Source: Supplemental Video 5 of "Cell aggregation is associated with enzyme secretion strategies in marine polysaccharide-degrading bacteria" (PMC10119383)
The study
The authors grow marine Vibrionaceae strains that differ in how much alginate-degrading enzyme (alginate lyase) they secrete. They follow single cells in microfluidic chambers to ask how secretion relates to the cells' growth and spatial behaviour on this algal polysaccharide.

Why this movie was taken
It is one of six movies, one per strain, covering a high-secreting and a low-secreting strain from each of three species. This one shows Vibrio sp. F13 strain 9ZC13, chosen as the high secretor of its pair, in a representative chamber 0.56 µm high, fed by diffusion from a flow channel with medium containing 0.1% alginate as the sole carbon source, at 25 °C. Cells can divide, stay or leave. The frames are not raw images: cells were segmented and tracked from phase-contrast images and drawn on black. Colours are lineage labels, not fluorescence: cells traced to the same founder share a colour. One image every 8 min; printed clock 00:00 to 23:52 h. Scale bar 10 µm.

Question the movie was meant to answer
How do the number and positions of cells, and of each founder's descendants, change over time on alginate?

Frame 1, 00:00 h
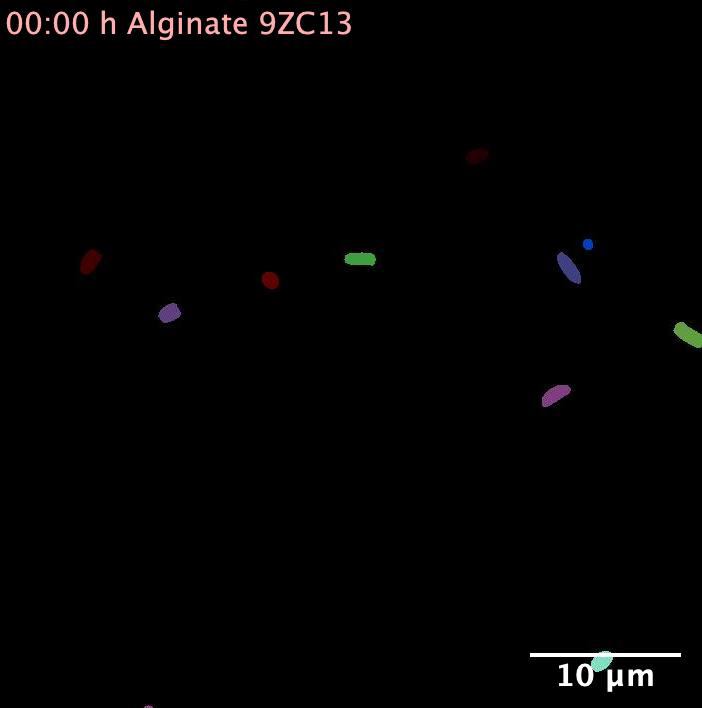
Vibrio sp. F13 9ZC13 is a marine bacterium feeding here on alginate, a brown-algal polymer of mannuronate and guluronate that is too large to enter the cell intact. In alginate-degrading vibrios generally, secreted lyases cut the chains outside the cell. The resulting oligomers are imported, broken down to monomers and fed into central metabolism. Because cutting happens outside, enzyme and products can diffuse to neighbours or wash away, so a cell's food supply may depend on how much lyase is secreted and how many cells are close by; in Vibrio cyclitrophicus, single cells grow slowly on alginate until they form groups [PMC11493405]. A high secretor might free enough oligomer to grow alone and spread out, or it might still gain from crowding. The movie can test this by following which founders divide and whether their descendants stay or leave, though it shows neither enzyme nor oligomers.

At the start the population is sparse: about ten founders, each its own lineage, lie mostly several cell lengths apart across a field about 47 µm wide, with no clusters. They range from rounded bodies about 1.5 µm long to rods of up to 2.6 µm. The rounded ones would fit starved or slowly growing cells, though one frame cannot show growth. The tiniest object, about 1 µm and beside a rod, may be a small cell or a segmentation fragment.

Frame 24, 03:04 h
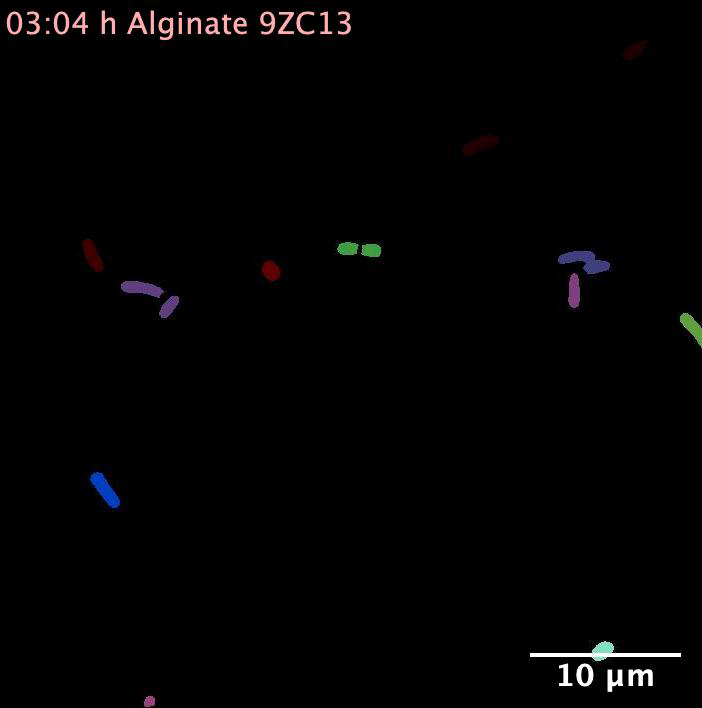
Most founders are now growing and some divide while still well separated, so these cells obtain usable carbon without a dense crowd, probably alginate oligomers freed by their own lyase, though stored reserves could also contribute. The slate-blue-labelled founder lengthens from about 2.6 to 3.5 µm, constricts by 01:04 h and has divided by 01:20 h. Both daughters divide again by 02:24 h, only about an hour later; one of the four is gone by 02:32 h and the remaining cells lengthen. Others lag: the central founder stays near 2.3 µm until about 01:40 h and splits by 02:56 h, the dim upper and leftmost founders lengthen without dividing, and the rounded cell beside the central founder hardly changes. Founders therefore differ in lag or viability.

Leaving already limits local build-up. The magenta-labelled founder divides by 01:44 h, one daughter is gone within 8 minutes, and the other lengthens and then leaves by 02:24 h. Probable swimmers also arrive: a touching pair stops at lower left by 02:24 h, and a cell about 3 µm long appears beside the rounded founder on the left by 02:56 h.

The lineage labels need caution here: the departing daughters took the label of the tiny object, which vanished by 00:24 h, and one slate-blue daughter took their founder's label.

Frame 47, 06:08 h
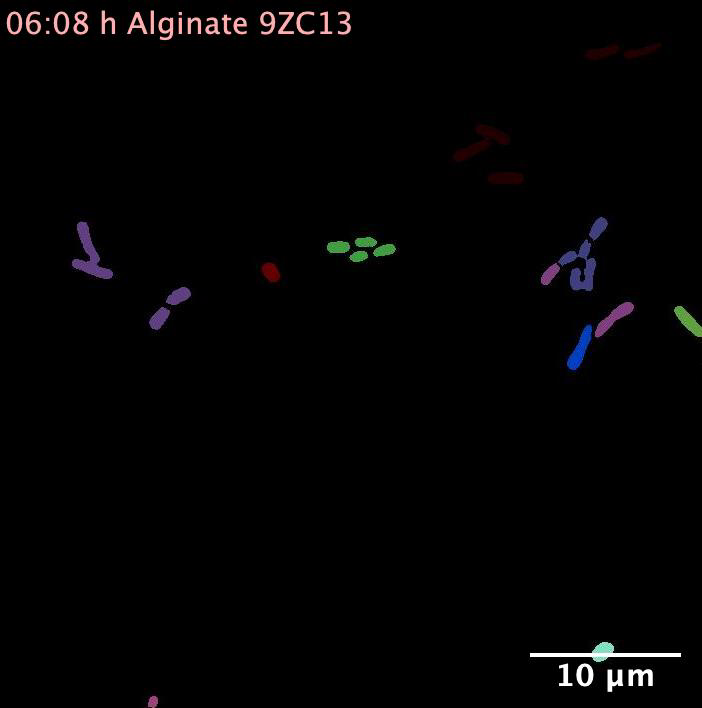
Growth has spread to most founders, and daughters that stay are starting to form small, loose family groups. The central pair lengthens, slides side by side and is four by 05:44 h, almost three hours after the previous division. The leftmost founder divides for the first time by 04:00 h and both daughters stay, while the dim upper founder has become two. The slate-blue founder's neighbourhood grows from three to about eight cells, doubling in roughly two hours. Its faster rate could mean that close neighbours share oligomers, but this founder also started earlier, so a physiological head start fits equally well. The U-shaped object is probably several touching cells merged by segmentation.

Cells still come and go. The lone cell at lower left is gone by 03:20 h, and one member of a nearby pair by 04:08 h. A full-length third cell joins the upper pair by 06:00 h although neither of that pair has shortened, so it probably swam in. Labels keep jumping: the lone cell's label reappears on cells already in the slate-blue group, and the leftmost founder's daughters take over the label of the neighbouring founder, so the group on the left is not a single lineage. The rounded cell beside the central founder remains non-growing, perhaps dormant or dead.

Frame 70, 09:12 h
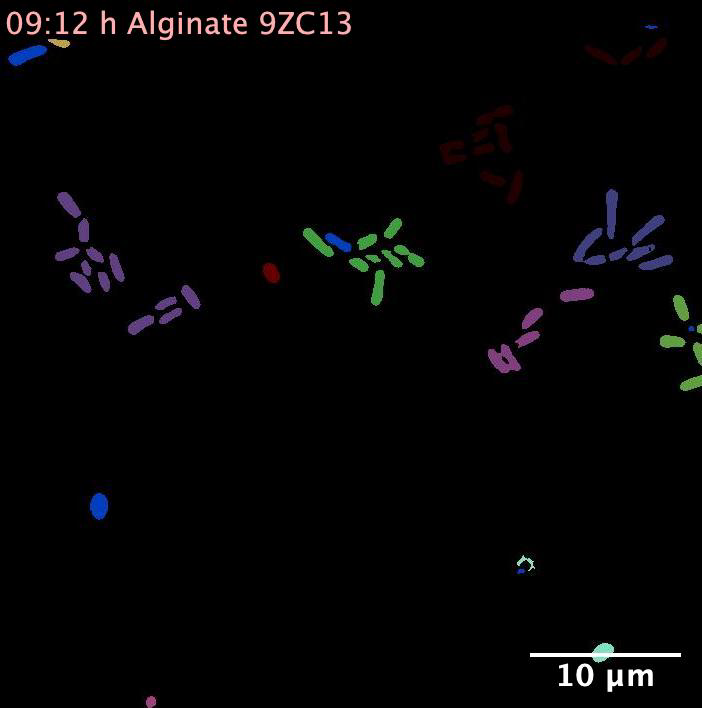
Growth is now widespread, and several families undergo about two rounds of division. The V-shaped pair on the left becomes about eight cells, the dim upper group goes from three to about eight, and the central four reach about ten. The central family now roughly doubles in two hours, against almost three before. Local oligomer build-up could explain this, but so could cells leaving lag. Sisters stay near their birthplace yet keep gaps between them, so the families are loose clusters rather than packed microcolonies.

Departure offsets division. The slate-blue family loses roughly half its cells by 06:40 h and has about three at 07:12 h, then regrows to about eight, erasing its head start. Its touching pair is gone by 06:32 h just as a similar pair appears about 5 µm away, where it joins the family below, so probably some only moved. That family in turn sheds cells: two drift from its edge at 08:32 to 08:40 h, probably new daughters of a resident, and are gone by 08:56 h. In Vibrio cyclitrophicus, alginate breakdown products make cells motile and leave groups [PMC11493405]; a similar response might drive leaving here, but oligomers are not visible.

The bright-blue label flickers onto resident cells of several families, so it probably marks broken tracks rather than one lineage. The isolated rounded cells still do not grow.

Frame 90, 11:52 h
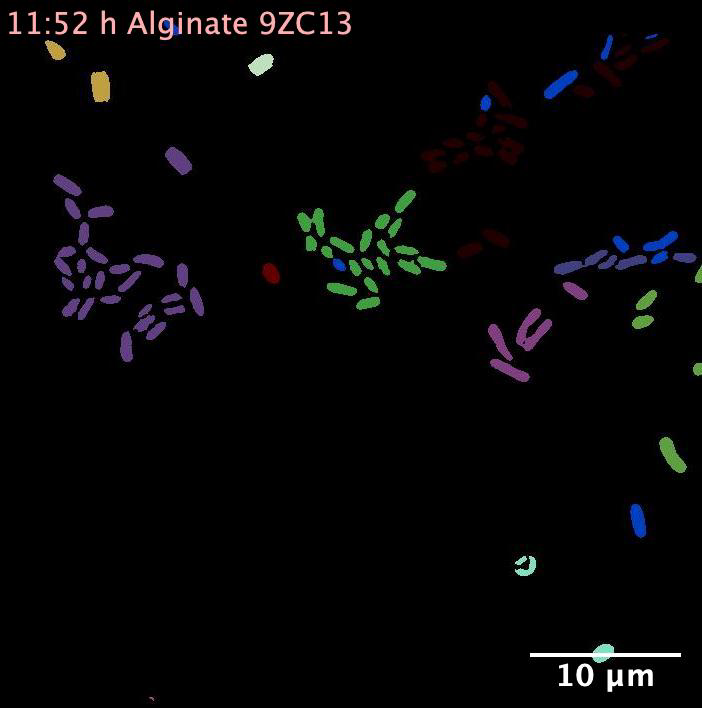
The families whose daughters mostly stay are becoming larger, loosely spaced clusters, while others shed cells about as fast as they make them. The central family goes from about ten cells to twenty and the two subgroups on the left from about twelve to twenty-six, almost closing the gap between them. Much of this gain is in place by 10:56 h, so net doubling takes over two hours and comes as a burst followed by a pause, which fits loosely synchronous divisions. Crowding therefore brings no further visible acceleration, although departures could hide faster division.

Cells inside these clusters are about 1.2 to 1.4 µm long, whereas many at the rims and in the sparse magenta-labelled family reach 2 µm or more. Inner cells may be dividing at smaller size on scarcer oligomers, but segmentation may trim crowded cells.

The magenta-labelled family stays near four or five, and the slate-blue one near eight, losing two outer cells between 10:56 and 11:28 h. Exchange continues: a pair settles beside the central family by 10:32 h, and a lone cell at lower left lengthens, then is gone by 11:20 h. The isolated rounded cell beside the central family remains inert.

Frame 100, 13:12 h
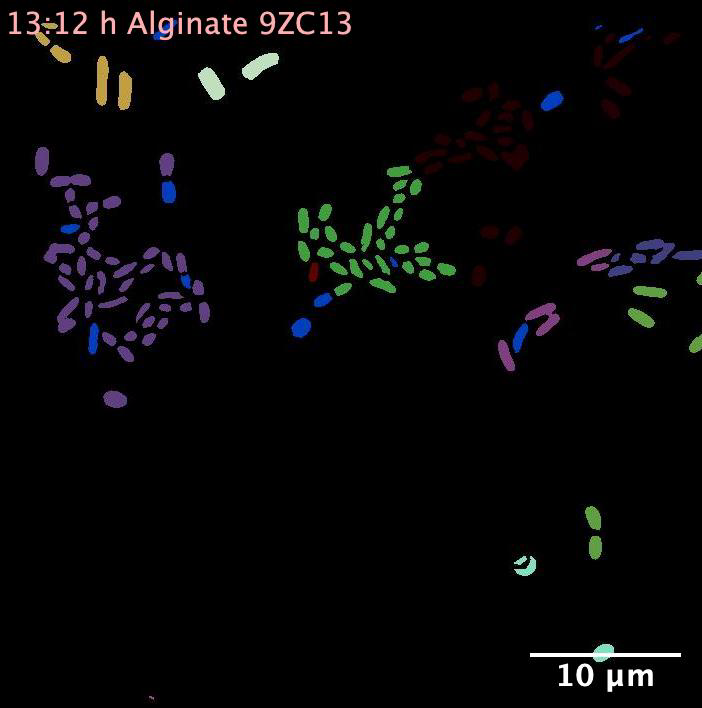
Growth by cells that stay is now joining families that began apart. The central family rises from about twenty to thirty cells and the left-hand one from about twenty-five to over forty, so net doubling takes roughly two hours, still without marked acceleration from crowding. The left subgroups have merged. A long rim cell of the central family constricts by 12:32 h, divides by 12:48 h, and its arm reaches the dim upper family by 12:56 h. Separate lineages can therefore probably share oligomers and lyase.

Crowding is still not required: a lone cell at lower right divides by 12:32 h. The magenta- and slate-blue-labelled families barely gain. One long magenta-labelled cell leaves by 12:08 h, another divides by 12:16 h, and two full-length cells appear beside the lone pale-labelled cell, probably swimmers settling.

The inert rounded cell leaves its place by 13:12 h. Its label on a slim central cell probably reflects relabelling, not revival; it may have been displaced nearby.

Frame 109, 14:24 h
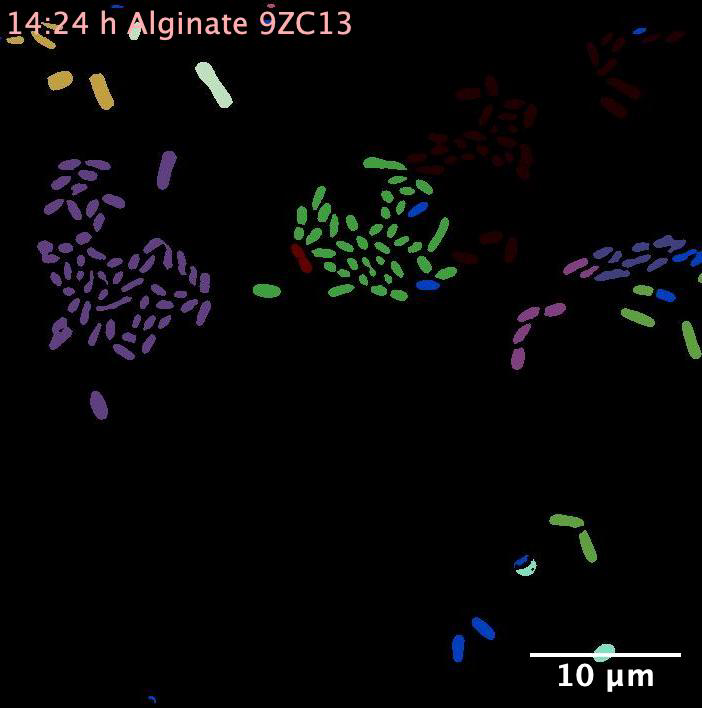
Net growth in the big clusters is slowing, while isolated cells still grow and divide. The central family rises from about thirty to forty cells and the left one from the low forties to just over fifty, so net doubling now takes about two and a half hours in the centre and nearer four on the left. The families both fill in and spread: the ground they cover grows by about a quarter in the central family and a sixth in the left one. Scarcer oligomers in the interior or more departures could each explain the slowing, and so could a pause between loosely synchronous rounds of division.

Departure is clear in smaller groups. The sparse family that has held near four cells loses two by 13:52 h, then its remaining two long cells divide by 14:24 h, restoring four. Two other pairs each lose one member by 13:36 h, and the cells left behind lengthen.

Dispersal can also start new groups. A long cell reaches the empty lower area by 13:36 h and has divided by 14:00 h, although it arrived nearly ready to divide. Better evidence for growth without crowding comes from the lone lower-right pair, whose cells lengthen from about 1.6 to 2.2 µm.

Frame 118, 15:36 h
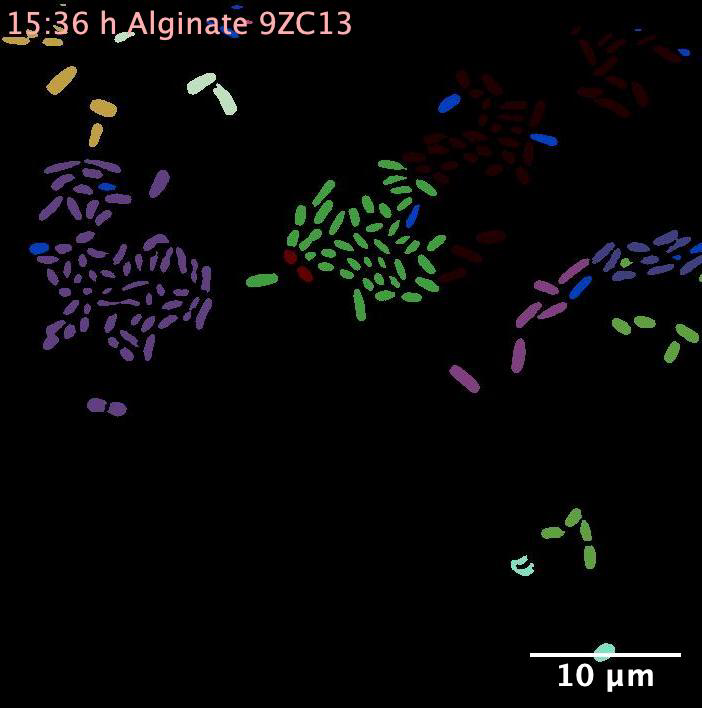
Cells away from the big clusters keep dividing while the clusters themselves pause. The central and left families each gain only about a tenth in 72 minutes, and the divisions easiest to follow are of long rim cells. These families have added cells in bursts with flat stretches between, so this may be the gap between loosely synchronous rounds of division rather than a standstill. The lone lower-right pair becomes four by 14:56 h, roughly two and a half hours after its previous division. The pale-labelled cell and the lone cell below the left cluster also divide. Well-separated cells therefore still get enough oligomer. Cluster interiors may be getting short of carbon, oxygen or another nutrient, as happens at high density in other Vibrionaceae on alginate [PMC11493405], and departures or missed small cells could contribute.

Post-division departure persists. A long swimmer docks on the dim upper family by 14:48 h and constricts, but only one short cell remains by 15:12 h. The new pair in the lower area leaves by 14:48 h, so that site was a stopover rather than the lasting new group I suggested. The outlying magenta-labelled cell may be an immigrant carrying a neighbour's label.

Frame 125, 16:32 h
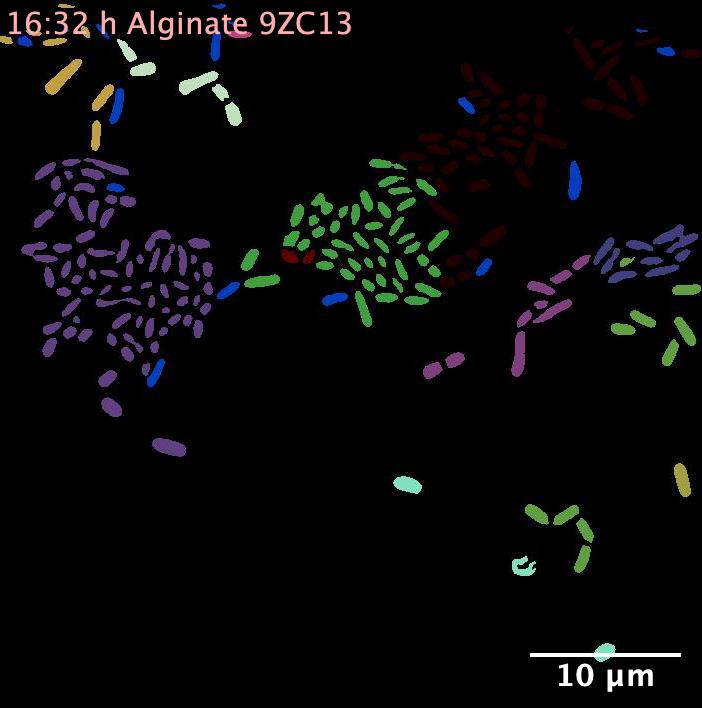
Growth has resumed in the big clusters while sparse cells keep dividing. The left family rises from about 59 to 77 cells in 56 minutes and the central one from about 41 to 45, so the earlier pause was at least partly a gap between division rounds. In the left family the number gains about 30% but total cell area only about 15%, so these cells divide faster than they enlarge and are getting smaller, as cells do when their food becomes scarcer, although segmentation may trim crowded cells. In the magenta-labelled family the outlying cell divides by 16:00 h, and two more cells appear to divide by 16:32 h. The two pale-labelled groups each gain a cell by division, and the lower-right four stay together and lengthen, so outlying cells still have enough oligomer.

Swimmers keep redistributing cells. Two reach the empty lower area by 15:52 h; one leaves by 16:08 h, while the shorter one stays and lengthens from about 1.7 to 2.1 µm. A long cell on the left cluster's upper rim elongates, then is gone by 16:24 h; short cells then appear between the two clusters, possibly its daughters. A full-length cell below the left cluster carries that family's label but is probably an arrival, because the divided pair there is still present and short.

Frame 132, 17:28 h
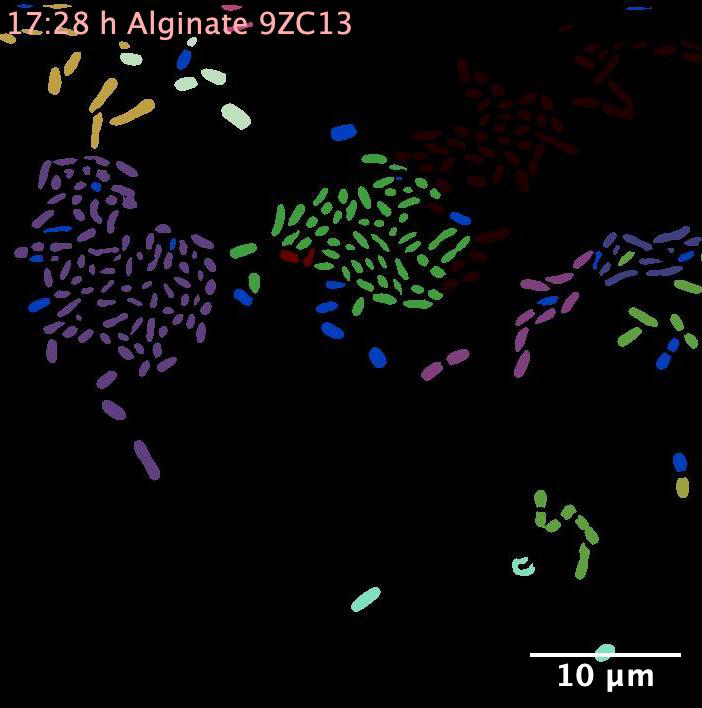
Cells outside and inside the big clusters are now passing through another round of division. The lower-right four become about seven by 17:28 h, a little over two hours after their previous division, and the daughters stay end to end. The small group at the right edge goes from five to seven, and two long magenta-labelled cells divide. The central family rises from about 45 to 54 cells and the left one from about 77 to 86. Their total cell area grows by less than a tenth, so clustered cells still divide but enlarge slowly. Sparse cells therefore lack no essential nutrient, while cells inside the clusters are probably more limited; departures could also lower the clusters' gain.

The cells between the two clusters also grow: the long one divides by 17:20 h and its daughters shift apart. One daughter takes the bright-blue label, as does one from the lone right-edge cell, so that label includes newborn residents as well as probable swimmers.

Motility persists. The lone cell in the empty area leaves its site by 17:12 h, and a similar cell appears about 8 µm away, briefly joined by another. Below the left cluster, a full-length cell lengthens from about 2.6 µm at 16:48 h to nearly 3.1 µm, so some settlers do grow, although a shorter outline there at 16:40 h leaves it uncertain that this is the earlier arrival.

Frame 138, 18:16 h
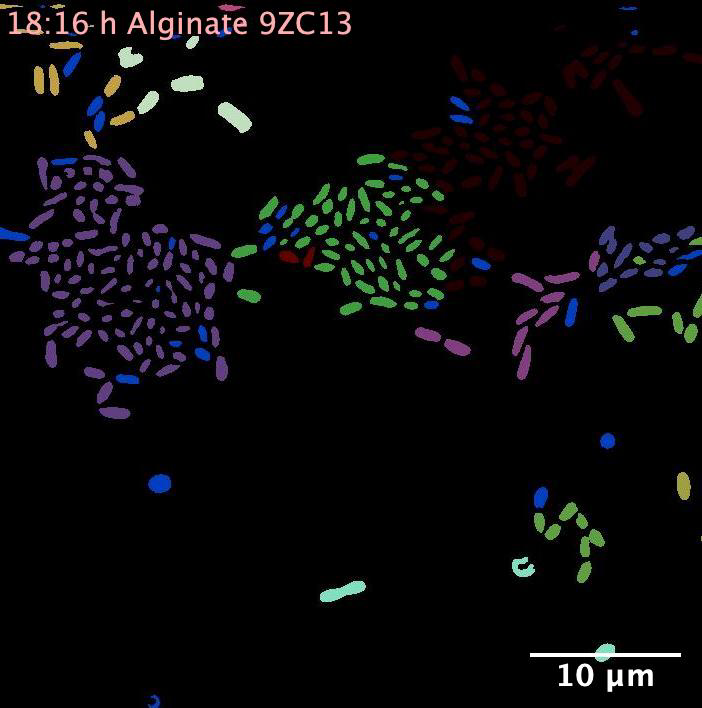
Sparse cells keep growing and dividing, and the two big clusters also gain cells. The left family goes from about 86 to 99 and the central one from about 54 to 60, while total cell area rises by only about 5%, so their cells continue to get smaller. The lone settler in the empty lower area lengthens from about 2.3 to 3.2 µm and starts to constrict. That pace would double its length in under two hours, so it needs no close neighbours. In the lower-right family the last long cell divides by 17:52 h, completing four to eight. Three long cells above the left cluster yield six, and the slate-blue family's long cells give way to shorter, more numerous ones, probably after near-synchronous divisions.

Movement continues to blur local growth. The settler below the left cluster does not stay. It leaves by 17:52 h, when a constricted cell of matching length appears on the cluster's rim and soon divides, probably the same cell. The lone right-edge cell loses its sister by 17:36 h, and the cells below the central cluster are gone by 18:08 h. Departures from rims therefore probably hold back the clusters' net gain, alongside any nutrient or oxygen shortage inside.

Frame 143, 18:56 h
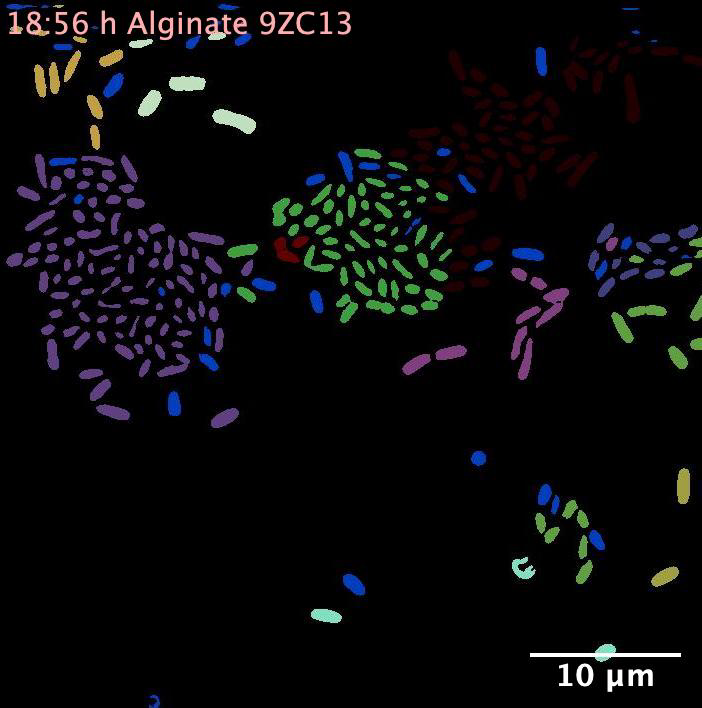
Sparse cells still complete their cycle while the big clusters hold nearly steady, near 100 and 60 cells, and motile cells are being redistributed around the cluster rims. The constricted settler in the empty lower area divides by 18:24 h. Both daughters stay and lengthen from about 1.6 and 1.9 µm to just over 2 µm, so this cell has both grown and divided far from any cluster, stronger evidence than the pair that left earlier.

Exchange goes both ways at the clusters. A long cell on the left cluster's lower rim detaches by 18:24 h and stops about 3 µm away. The long pair on the dim upper family is gone by 18:48 h, and by 18:56 h full-length cells sit on the central cluster's upper rim and in the gap between clusters, probably arrivals, some perhaps from nearby. In the magenta-labelled family, a division is offset by departures. The clusters' near-constant number over these 40 minutes, coming straight after a round of division, need not mean that growth has stopped inside them, although local shortage remains plausible.

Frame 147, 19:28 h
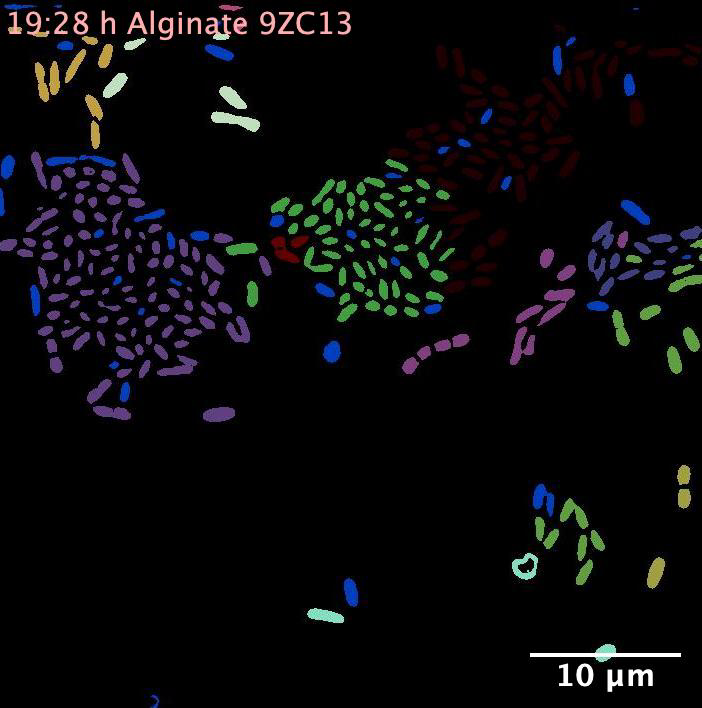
Sparse and rim cells are passing through another round of division, while the two big clusters change little in number. The two-cell magenta-labelled outpost below the central cluster becomes three by 19:20 h and four by 19:28 h. The lone right-edge cell divides by 19:20 h, as does a long left-cluster rim cell facing the gap; a long cell of the dim upper family has split too. Cells at the rim and beyond therefore still get enough oligomer, which remains consistent with a local shortage inside.

Surface contact seems weak and brief. Several full-length cells gather between the clusters around 19:12 h, but most are gone by 19:28 h, and the probable arrival on the central cluster's upper rim has left by 19:12 h. In the empty lower area, both daughters stay; one lengthens from about 2 to 2.4 µm, while its sister repeatedly changes angle near one spot, perhaps held loosely at one end. Such cells may be able to feed without lasting attachment.

